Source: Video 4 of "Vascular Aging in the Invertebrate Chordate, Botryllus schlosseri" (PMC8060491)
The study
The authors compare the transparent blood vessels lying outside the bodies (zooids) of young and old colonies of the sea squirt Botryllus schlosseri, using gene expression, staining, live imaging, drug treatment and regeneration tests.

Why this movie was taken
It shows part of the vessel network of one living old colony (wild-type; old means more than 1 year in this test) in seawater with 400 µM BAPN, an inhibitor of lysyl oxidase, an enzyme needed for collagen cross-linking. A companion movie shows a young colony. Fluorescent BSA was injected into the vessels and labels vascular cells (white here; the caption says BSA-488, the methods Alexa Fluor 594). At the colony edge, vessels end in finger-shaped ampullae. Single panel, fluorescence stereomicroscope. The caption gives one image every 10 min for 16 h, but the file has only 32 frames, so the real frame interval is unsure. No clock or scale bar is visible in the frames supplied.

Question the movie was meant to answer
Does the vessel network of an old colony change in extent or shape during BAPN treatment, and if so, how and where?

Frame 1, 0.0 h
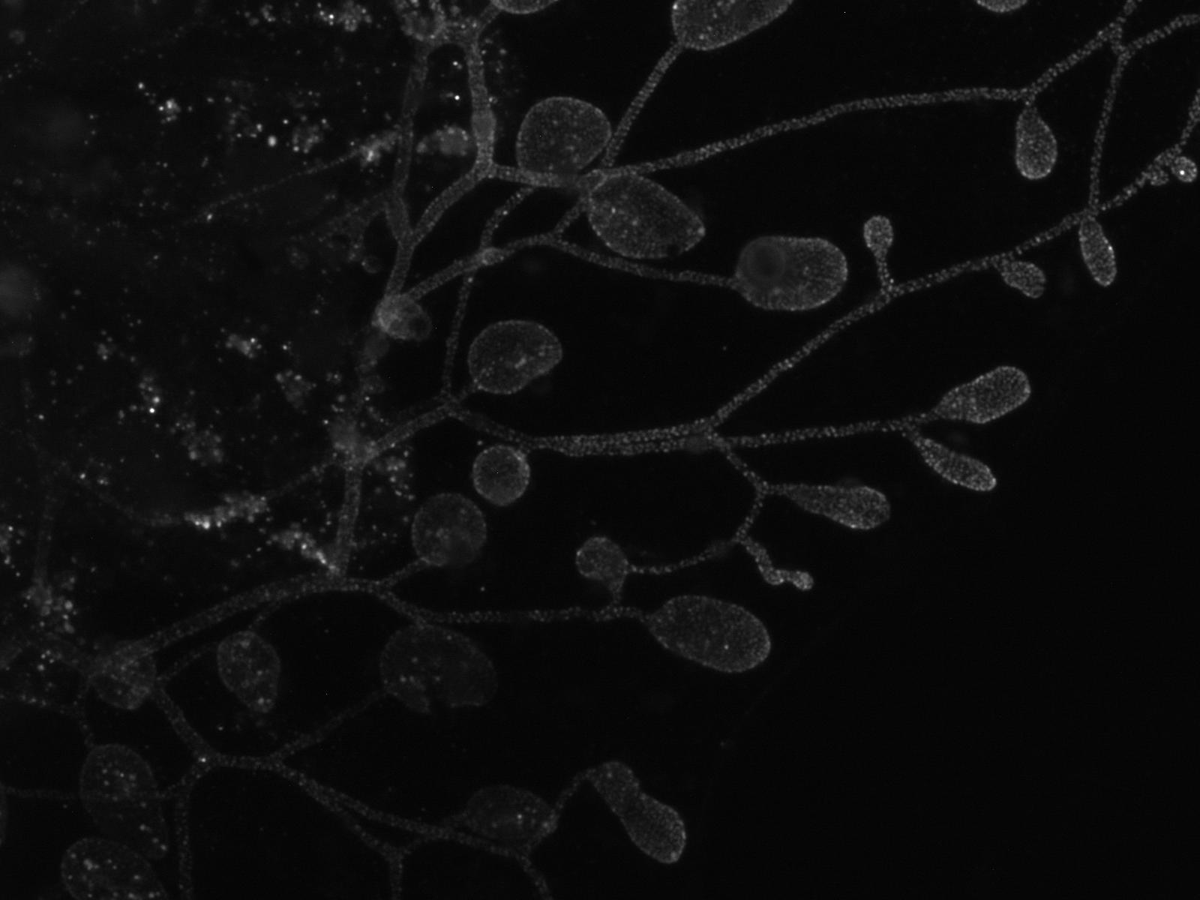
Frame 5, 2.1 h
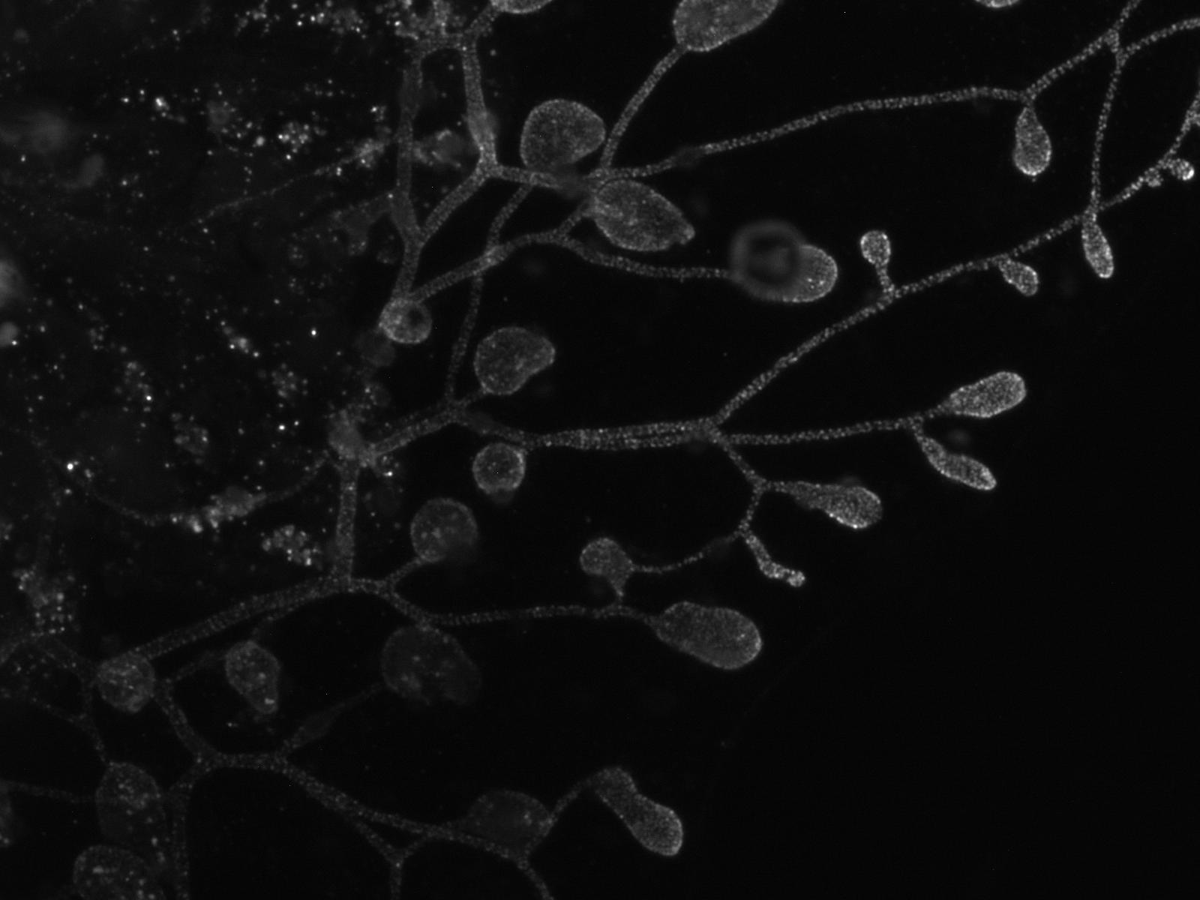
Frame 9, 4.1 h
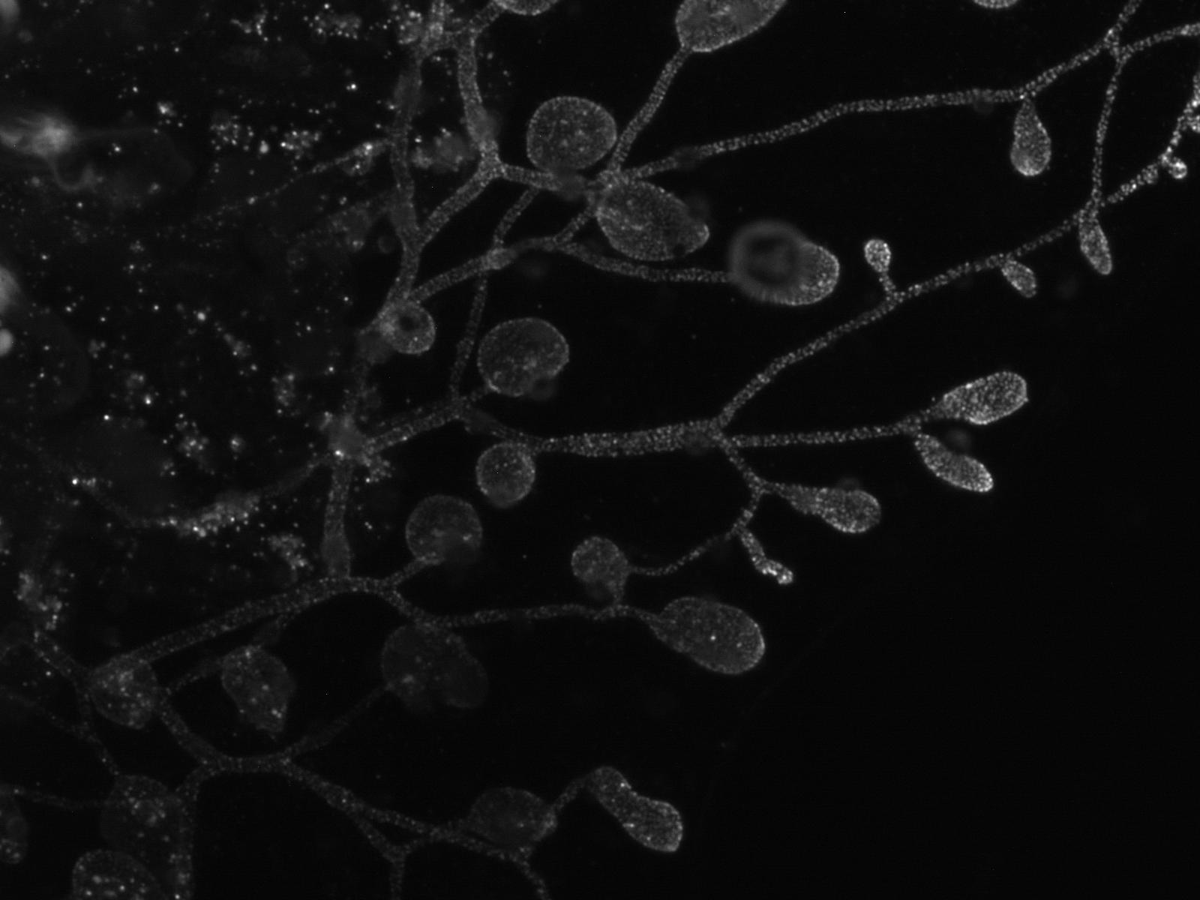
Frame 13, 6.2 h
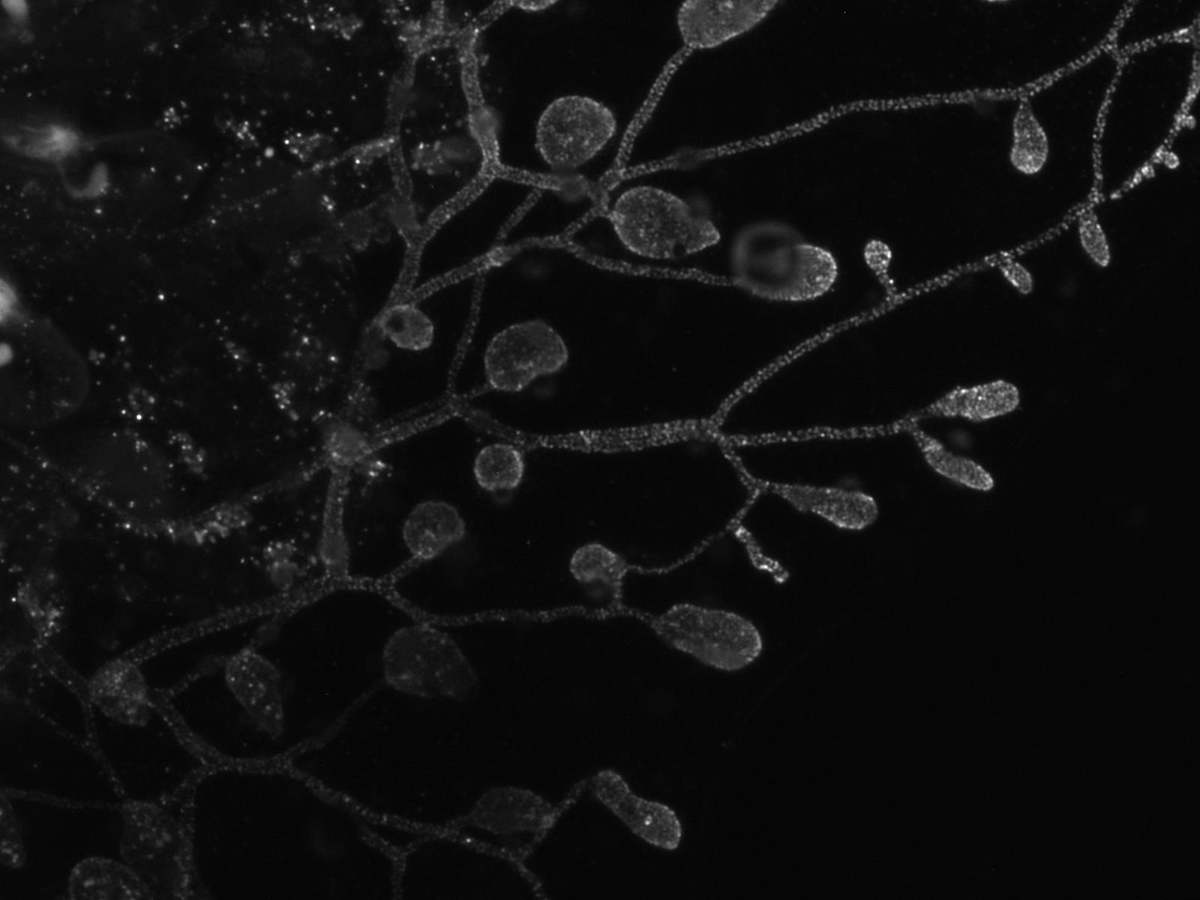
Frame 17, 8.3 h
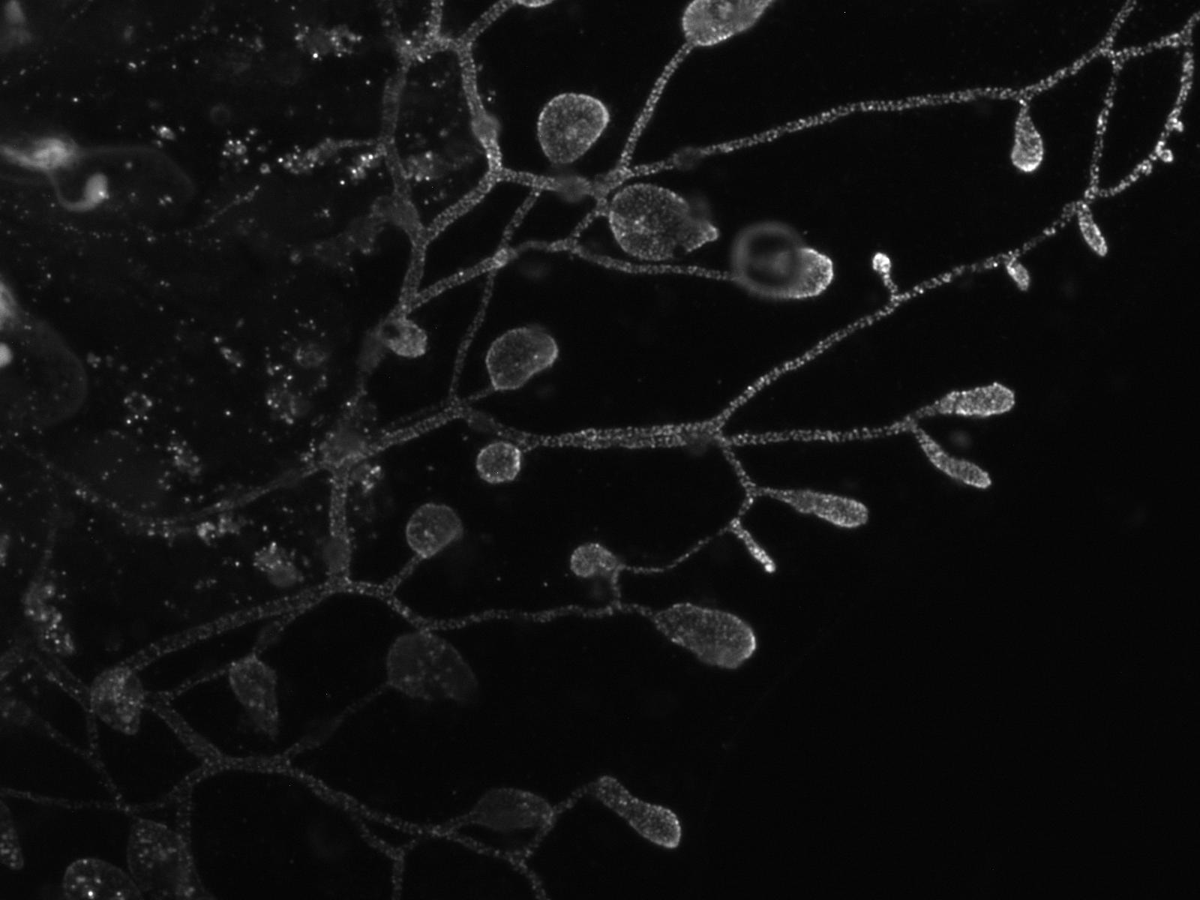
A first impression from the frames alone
One short cross-vessel shortens by about a third while staying straight and open. The earlier notes measured about 10% shortening by 6 h, 30% by 12 h and 35% by 16 h, with a pause near 13-14 h. It does not lengthen when the ampullae refill, so it is not part of their pulsing. Staying straight suggests active wall shortening, rearrangement of wall cells or local tunic contraction, not passive slackening (inference). Such strong remodelling without a break may be an early, non-regressive response to altered matrix, or normal margin turnover.

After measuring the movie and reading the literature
Marginal vessel loop tightens within a still tunic
In one old sea-squirt colony given a collagen cross-linking inhibitor, a vessel bridge at the colony margin shortened by 32% and four of the five sides of its small loop shortened by about a quarter or more, while most tunic marks that could be followed nearby moved little; without an untreated old colony the cause is unknown.

What is missing comes first: there is no untreated old time-lapse, no cutting test and no usable cell tracking. This movie can show that a vessel shortens; it cannot show why.

Botryllus vessels are epithelial tubes in a clear tunic. BAPN makes young vessels regress almost completely; old colonies lose 11.8% of bed perimeter. The claim was that one bridge between two marginal vessels of an old colony shortens by a third, straight and open.

The shortening is real. The bridge goes from 158 px to 118 px at frame 24 and 108 px at frame 32, a 32% loss, with 23 of 31 steps downward. Image drift is at most 2.5 px. It stays nearly straight. 'Open' cannot be judged: wall width is unchanged but no lumen is imaged. It is not ampulla pulsing: length is uncorrelated with the area of 4 of 4 ampullae after detrending, although those ampullae also shrink slowly.

It is not one vessel. Four of five sides of the bridge's mesh shorten by 24% or more and the fifth by 9%; mesh area falls 45% between frames 11 and 32. Over 14 measured segments, 6 shorten by at least 17% and 7 stay within 4%. Two stable ones count against a rule that the margin shortens: T3-lo touches the mesh, and T1-R leads to marginal ampullae.

The tunic does not shrink with the vessels where marks could be followed: beside, below and to the lower right of the bridge they move about 2-5 px, mostly downward, while the lower junction rises 31 px. A few patches gave larger shifts, and none directly above the mesh was reliable throughout, so local tunic motion is not fully excluded.

Tension is an inference from straightness and the neighbour bent towards the bridge. Whether wall cells crowd or are lost is undecided: counting failed its synthetic control, tracking barely beat its null, and intensity was only suggestive.

In the young BAPN movie 2 of 2 hand-measured stalks shorten by 31% and 61% by frame 13, so vessel shortening is ordinary in regression and 'non-regressive' is unsupported. I read this as patchy, partial margin retraction of the known kind (about 55%), with normal margin turnover the main rival (about 30%). Figure 6C,D shows its start and end without comment. Only the segment-level description is new, from one colony.

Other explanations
1) Normal turnover of an old margin, unrelated to BAPN: about 30%; fits the localisation; cannot be tested here.
2) Pull from outside the frame or by the outer arm: about 10%. Outer arms shorten as well and the loop reaches the frame edge until about frame 11. Passive approach would tend to bow the bridge; it stays straight, but the bridge could resorb length. Not separable without cutting.
3) Junction zipping: minor. Lower shared stem grows 17 to 26 px but upper shrinks 19 to 10; outer-vessel junctions still approach 190 to 135 px.
4) Slow emptying of the network: the 4 measured ampullae shrink over the movie, which is for it; 7 vessels keeping length and unchanged bridge width are against it.
5) Local tunic contraction: against it, marks below and left of the bridge; untested directly above the mesh.
6) Ampulla pulsing: tested and not supported (4 of 4 ampullae uncorrelated). 7) Drift or zoom: rejected. Tilt: unlikely, no z data.
Wall compaction versus cell loss within the bridge: undecided, see rejected tests.

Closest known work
Nearest opened: PMC8060491 (source; passages and Fig 6): weak BAPN regression in old colonies. Same movie and process. What is left as new is only which segments shorten, by how much, and that nearby tunic marks mostly stay put.
PMC3988187 (opened, passages): marginal vessel remodelling after ampullectomy, resident immobile vascular cells; regeneration, not shortening.
PMC4173039 (opened, passages): marginal vessel, sprouting and fusion; no shortening found in the passages read.
PMC9720745 (opened, passages): rhythmic contraction of the network at about 0.011-0.013 Hz, far faster than this trend.
PMC4401649, PMC8318303 (abstracts only): zebrafish vessel pruning by cell rearrangement.
Rodriguez 2017 and Madhu 2020, cited by the source for global regression in young colonies, were searched for and not found; unread, and could already describe this.

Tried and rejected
Wall-dot tracking: adjacent frames score 0.60-0.85, unrelated frames 0.54-0.73; 30-min spacing too coarse. Dot counting: about 38 to 29 dots at nearly constant density (0.25 to 0.26 per px) hints at cell loss, but synthetic compaction gave 27-33 dots, so the count cannot tell. Label per length: bridge x3.33 against x2.0-2.7 in 4 stable vessels leans to compaction, but the shortening upper vessel shows only x2.57. Tunic patches contaminated by vessels or at the search limit: (1142,240), (1150,265), (1150,110), (1060,110), (1045,200); masked repeat in a check. Frame 23 has a raised background. Times are nominal: 32 frames spread over 16 h. Young-stalk lengths are hand-read, with visible stage drift or tunic motion.

